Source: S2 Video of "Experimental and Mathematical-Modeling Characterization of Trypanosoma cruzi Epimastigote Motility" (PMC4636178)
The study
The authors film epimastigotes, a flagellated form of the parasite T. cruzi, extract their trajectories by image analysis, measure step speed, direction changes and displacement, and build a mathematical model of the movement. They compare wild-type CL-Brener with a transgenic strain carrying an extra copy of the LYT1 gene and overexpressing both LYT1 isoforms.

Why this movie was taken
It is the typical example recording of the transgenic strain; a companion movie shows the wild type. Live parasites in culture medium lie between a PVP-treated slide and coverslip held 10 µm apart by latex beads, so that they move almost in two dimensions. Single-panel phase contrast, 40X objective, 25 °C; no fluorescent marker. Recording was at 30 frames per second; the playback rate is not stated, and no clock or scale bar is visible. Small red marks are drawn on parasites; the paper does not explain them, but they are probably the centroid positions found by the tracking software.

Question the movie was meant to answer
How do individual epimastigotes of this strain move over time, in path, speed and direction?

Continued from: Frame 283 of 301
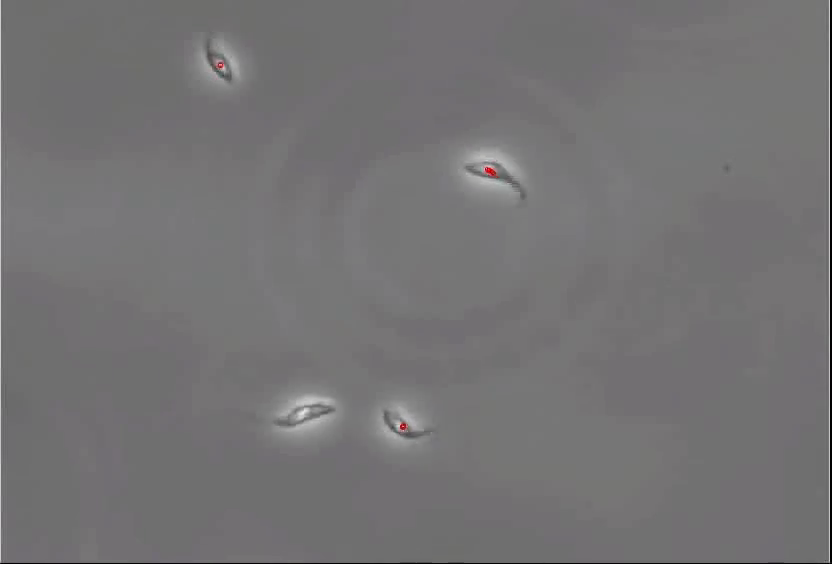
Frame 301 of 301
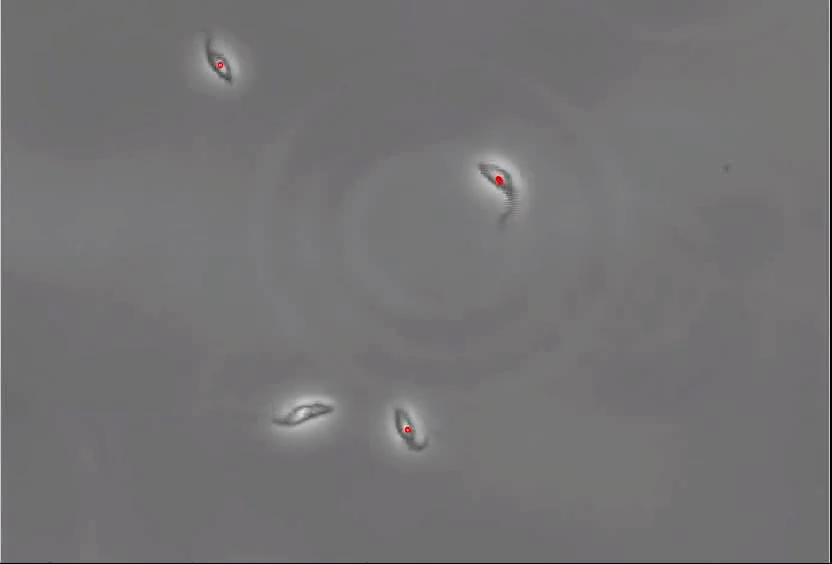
The central cell ends the movie still steering toward the side its flagellum has favoured since the start. Over about 0.6 s, if every frame was kept, the flagellum curves progressively until its tip points back beneath the body, about half as far again off the body axis as before. The body turns about 25–30° the same way and advances flagellum-first by roughly a quarter of a body length, a pace close to its usual one, so the deeper curve yields more turning without clearly costing travel.

The marked neighbour continues the swing begun just before. Its flagellum stays on the same side and tightens into a hook, while the body counter-rotates another 25° or so, gradually this time, with little displacement. The upper and unmarked cells stay in place.

Over the roughly 10 s, three movement patterns appear: curved progress under a persistent bend bias, reorientation by alternating bends, and rocking with almost no travel. These few cells cannot show whether extra LYT1 causes any of them; that needs the wild-type comparison.

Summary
Each epimastigote swims with one anterior flagellum. Viscosity prevents coasting, so a path is the sum of strokes that propel, turn or cancel. Times assume every 30 fps frame was kept (about 10 s in all).

The central cell curved toward one side from the first frames to the last. Its body turned through about 320°, and it travelled about four body lengths flagellum-first at a steady 0.4 body lengths per second, yet finished only about one from its start. Its flagellum changed between more and less bent in almost every successive frame (about 14–15 beats per second unless the camera hides a faster beat) and practically never crossed to the other side. This fits a lasting average bend with a fast beat superimposed; turning slowed when that bend became shallower.

The marked neighbour swung its flagellum from side to side while its body counter-turned, notably near 3.2, 3.8, 6.5 and 9.3 s. It still gained about 1.5 body lengths in roughly its original direction, partly in two jumps of about a third of a body length during large bends (near 3.3 and 6.3 s), partly while beating rapidly with the flagellum nearly in line.

The upper cell crept about half a body length flagellum-first, mostly before 7 s. It rocked by some 30° about four times a second until nearly 3 s, then less regularly, and was almost still from 7 to 9 s. The unmarked cell rocked by 10–20° and shifted about a fifth of its own length. Both drifts are too slow to notice from one note to the next.

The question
The movie answers this partly. Individual paths are clear: an arc of nearly a full turn for the central cell (frames 1, 84, 149, 231, 301), slow one-way progress with large body swings for the neighbour (frames 84–126, 193–200, 274–283), and slight creep for the other two. Net progress was flagellum-first in all four, in different directions, while a speck of debris stayed put, arguing against bulk flow. Speed varied between cells and moments, but without a clock or scale bar I can give only approximate body lengths. Wave direction is unresolved, and beat frequency is only an estimate for the central cell.

In the companion wild-type movie some tracked cells swim faster, and their streaks of recent positions are typically about three times as long, while many other cells in that field stay put. Published work also finds that wild-type epimastigotes vary, some swimming productively and some tumbling (PMC8777028). Four cells, one untracked, cannot describe the strain, and one movie of each cannot show an effect of LYT1.

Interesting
1. The central cell's arc kept one handedness. It could reflect uneven dynein activity, an asymmetric flagellar attachment, or drag from the nearby glass. In *Leishmania* the asymmetric beat has a fixed polarity, and so does the static bend of paralysed mutants (PMC7595685), so a built-in bias is plausible. The arc is certain; its cause is not. Many cells could be tracked in chambers of different depth, with high-speed imaging of flagellar curvature.

2. The swinging neighbour ended farther from its start than the steadily curving cell. Paired swings may cancel in heading while leaving forward progress, whereas a small constant bias closes the path. I am fairly sure of the comparison, but it is two cells, and the neighbour's later swings gained almost nothing. Longer tracks could relate bend asymmetry to mean squared displacement.

3. Two cells rocked but barely advanced, and one of them went from regular rocking to near stillness within the movie. They may stick weakly to the glass, use a less effective beat, or be at another cell-cycle stage; I cannot choose. Gentle flow would reveal adhesion, high-speed imaging would show wave direction, and DNA staining of kinetoplasts and nuclei would stage the cells.

